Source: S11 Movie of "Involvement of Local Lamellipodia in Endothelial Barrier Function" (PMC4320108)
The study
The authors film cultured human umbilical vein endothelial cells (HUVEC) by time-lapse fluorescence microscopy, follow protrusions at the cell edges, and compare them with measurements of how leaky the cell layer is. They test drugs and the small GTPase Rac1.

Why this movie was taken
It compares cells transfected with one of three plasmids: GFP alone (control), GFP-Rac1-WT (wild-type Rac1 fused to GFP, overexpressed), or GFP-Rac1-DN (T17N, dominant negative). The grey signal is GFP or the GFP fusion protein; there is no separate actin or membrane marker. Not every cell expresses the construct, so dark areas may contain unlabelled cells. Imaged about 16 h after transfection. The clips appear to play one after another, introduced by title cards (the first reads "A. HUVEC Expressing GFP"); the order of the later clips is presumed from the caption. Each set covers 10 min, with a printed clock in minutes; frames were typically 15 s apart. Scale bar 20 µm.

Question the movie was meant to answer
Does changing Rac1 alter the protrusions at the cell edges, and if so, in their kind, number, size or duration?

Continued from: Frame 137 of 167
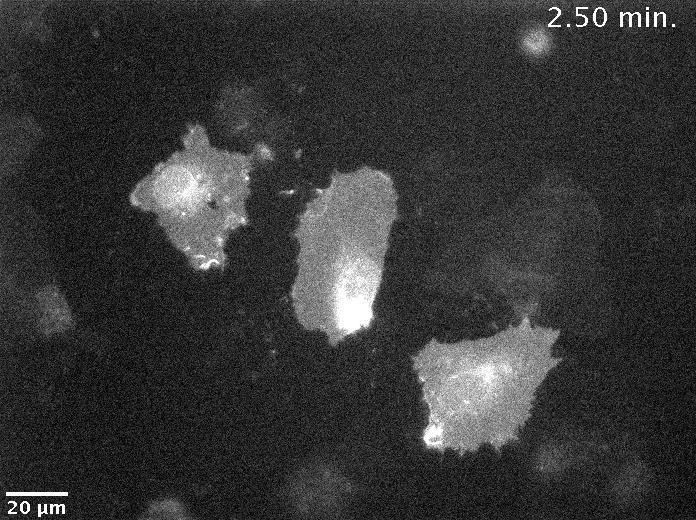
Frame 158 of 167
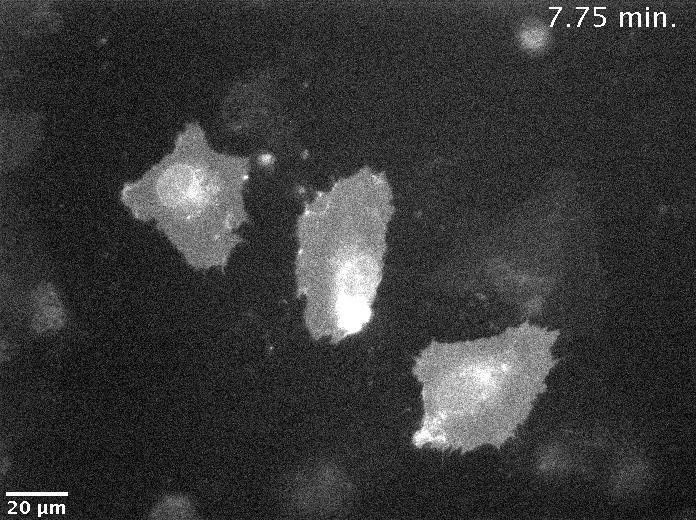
The leftmost dominant-negative Rac1 cell makes a small protrusion that lasts, although none of these cells advances a sheet as far as the lamella held by the wild-type Rac1 cell. Its lower-end ridge flattens into a thin rim by 3.5 min and is nearly gone by 5 min, which supports a transient ruffle over an aggregate. The corner facing away from the central cell extends about 3 µm, mostly by 4 min, brightens with folds around 4.25–6 min, and then holds its tip to 7.75 min. From about 6.25 min it widens along its lower side, while small jagged teeth advance on the opposite flank. The cell therefore gains area rather than merely crumpling, which points to residual Rac1 activity or another route to actin assembly, with adhesions holding the new edge.

The central cell, previously almost still, draws in its lower flank by 3–4 µm and becomes more spiky, probably through actomyosin tension leaving retraction fibres at adhesions, though microspikes are possible. A small lobe pushes out at its lower end after about 6.25 min. The lower cell's corner fold shifts outward about 2 µm. Small, local protrusions fit reduced Rac1 signalling with residual actin assembly, but three cells cannot establish reduced size, and the leftmost corner argues against uniformly brief protrusions.

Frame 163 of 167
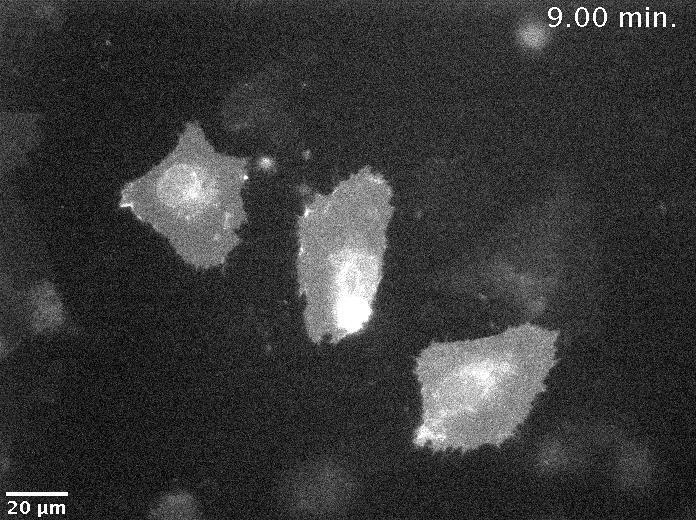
The leftmost dominant-negative Rac1 cell keeps adding area along its edge. The bay between its outer corner and the rest of the lower flank fills in by up to about 3 µm, mostly around 7.75–8.5 min, leaving a straighter flank. The corner's lower bulge is thus absorbed into the advancing edge more than withdrawn. Thin-sheet growth from residual Rac1 activity or another Arp2/3 route would explain this, although tension pulling the outline straight may help shape it. At 9 min a sharp bright line appears on the lower side of the corner tip, and the edge just below it draws in slightly. Membrane is probably being folded there, by contraction or by a small ruffle lifting off the substrate; the brightness reflects stacked membrane and GFP-Rac1-DN, not active Rac1. The tip itself has kept the ground it gained earlier, so this protrusion is small but has lasted about 5 min beyond its growth.

Elsewhere, the lower cell's corner fold dims and becomes more diffuse, perhaps as it flattens, while its toothed margins hold. The central cell barely moves beyond slight reshaping of its notched lower end. Broad, far-reaching lamellae still do not form, but T17N has not stopped slow local spreading.

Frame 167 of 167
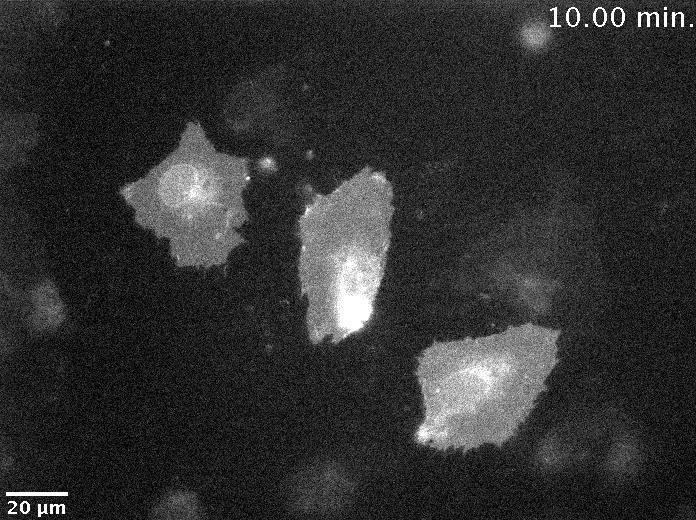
The leftmost dominant-negative Rac1 cell makes one more small local advance just as recording ends. The bright fold at its outer corner breaks into spots by 9.25 min and fades by 9.75 min, as the lower side of that corner draws in by 2–3 µm. Meanwhile the adjoining lower flank moves outward by 2–3 µm and becomes stepped and toothed, continuing the spreading of the last note at a faster pace and still advancing at 10 min. Withdrawal at the corner and growth a few micrometres away show how locally the edge is controlled. Membrane from the fold may feed the sheet, or new actin assembly may push it out; residual Rac1 activity or another Arp2/3 route could drive either.

The central cell and the lower cell, which keeps its bright corner fold, change little. Over 10 min the leftmost cell gained roughly 15% in spread area, the central cell lost about 7% and the lower cell stayed level, so T17N did not impose one behaviour. Its protrusions here reached about 4 µm, less than the 8 µm lamella of one wild-type Rac1 cell or the roughly 10 µm process of a control, but one was held for 6 min. That could fit Rac1 supporting protrusion reach, but a few cells cannot establish it, and barrier function was not measured here.

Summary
Endothelial cell edges advance where actin assembly outpaces retrograde flow and contraction, and adhesions decide whether a sheet stays down or folds back as a ruffle. Rac1, through WAVE and Arp2/3, is known from other work to drive much of this advance; none of these partners is labelled here.

Control cells reshaped small parts of their perimeter while their bodies stayed put. The uppermost cell ruffled at about 1.75–2.5 min, formed a thick lobe by 5.25 min, then spread a lamella over its existing thin contact with the central cell, folded it back, and bridged again by 10 min. The broad cell pushed a process out roughly 10 µm and withdrew it.

With extra wild-type Rac1, one cell pushed out a lamella of roughly 8 µm, mostly between 1.5 and 4 min, and held it to 10 min. Its bright neighbour ruffled and extended or withdrew short corner processes with no net gain in area.

Dominant-negative cells stayed spread but behaved differently from one another. The leftmost ruffled, advanced one corner about 4 µm by 4 min and held it to 10 min, then filled out its lower flank, gaining roughly 15% in area. The central cell shrank by about 7%, and the lower one stayed level.

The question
Partly. Changing Rac1 did not abolish any obvious kind of protrusion: sheets, ruffles or small jagged processes occurred throughout, and dominant-negative cells still ruffled (frames 127–137) and advanced (136–143, 158–167). Size gives a hint: dominant-negative advances reached about 4 µm, against 8 µm for one wild-type Rac1 lamella (frames 71–111). But a control process reached roughly 10 µm (frames 21–40), so enlargement by wild-type Rac1 is not shown. Duration does not separate the conditions: one wild-type and one dominant-negative protrusion were each held for about 6 min, while several control ones withdrew. Number cannot be judged without counts. Few cells, variable expression, noisier Rac1 clips and soluble versus membrane-associated reporters limit comparison. Many-cell edge tracking is needed.

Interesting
1. A control cell's thick lamella advanced about 10 µm over an existing thin contact with the central cell by 8 min, then folded back as a bright ridge by about 9 min before a sheet bridged them again. This could be the overlap-and-retract cycle by which junction-associated lamellipodia renew VE-cadherin adhesions in other work (PMC7815704). The movement is clear, a junction is not. Test with VE-cadherin-mCherry and two-colour mosaic labelling.

2. Ruffles in control cells were followed, at the same place, by round GFP-excluding spots: a cluster in the uppermost cell at about 3–4.75 min, and spots in the central cell's lamella by about 7.5 and 9 min. They may be macropinosomes, meaning that ruffles also take up fluid or membrane; moderate confidence, because one ring-shaped ruffle became a lasting spot, though fluid uptake is unlabelled. Test with fluorescent dextran uptake, with and without Rac1 inhibition.

3. The leftmost dominant-negative cell spread and held its new edge at a GFP level similar to its neighbours, one of which shrank. The block may be incomplete or actin assembly may use another route; in other cells some T17N was found GTP-bound, so it may not be purely inhibitory (PMC12702776). The spreading is clear and the cause unknown. Test with a Rac1 activity sensor, Rac1 knockdown and Arp2/3 inhibition in cells of matched expression.

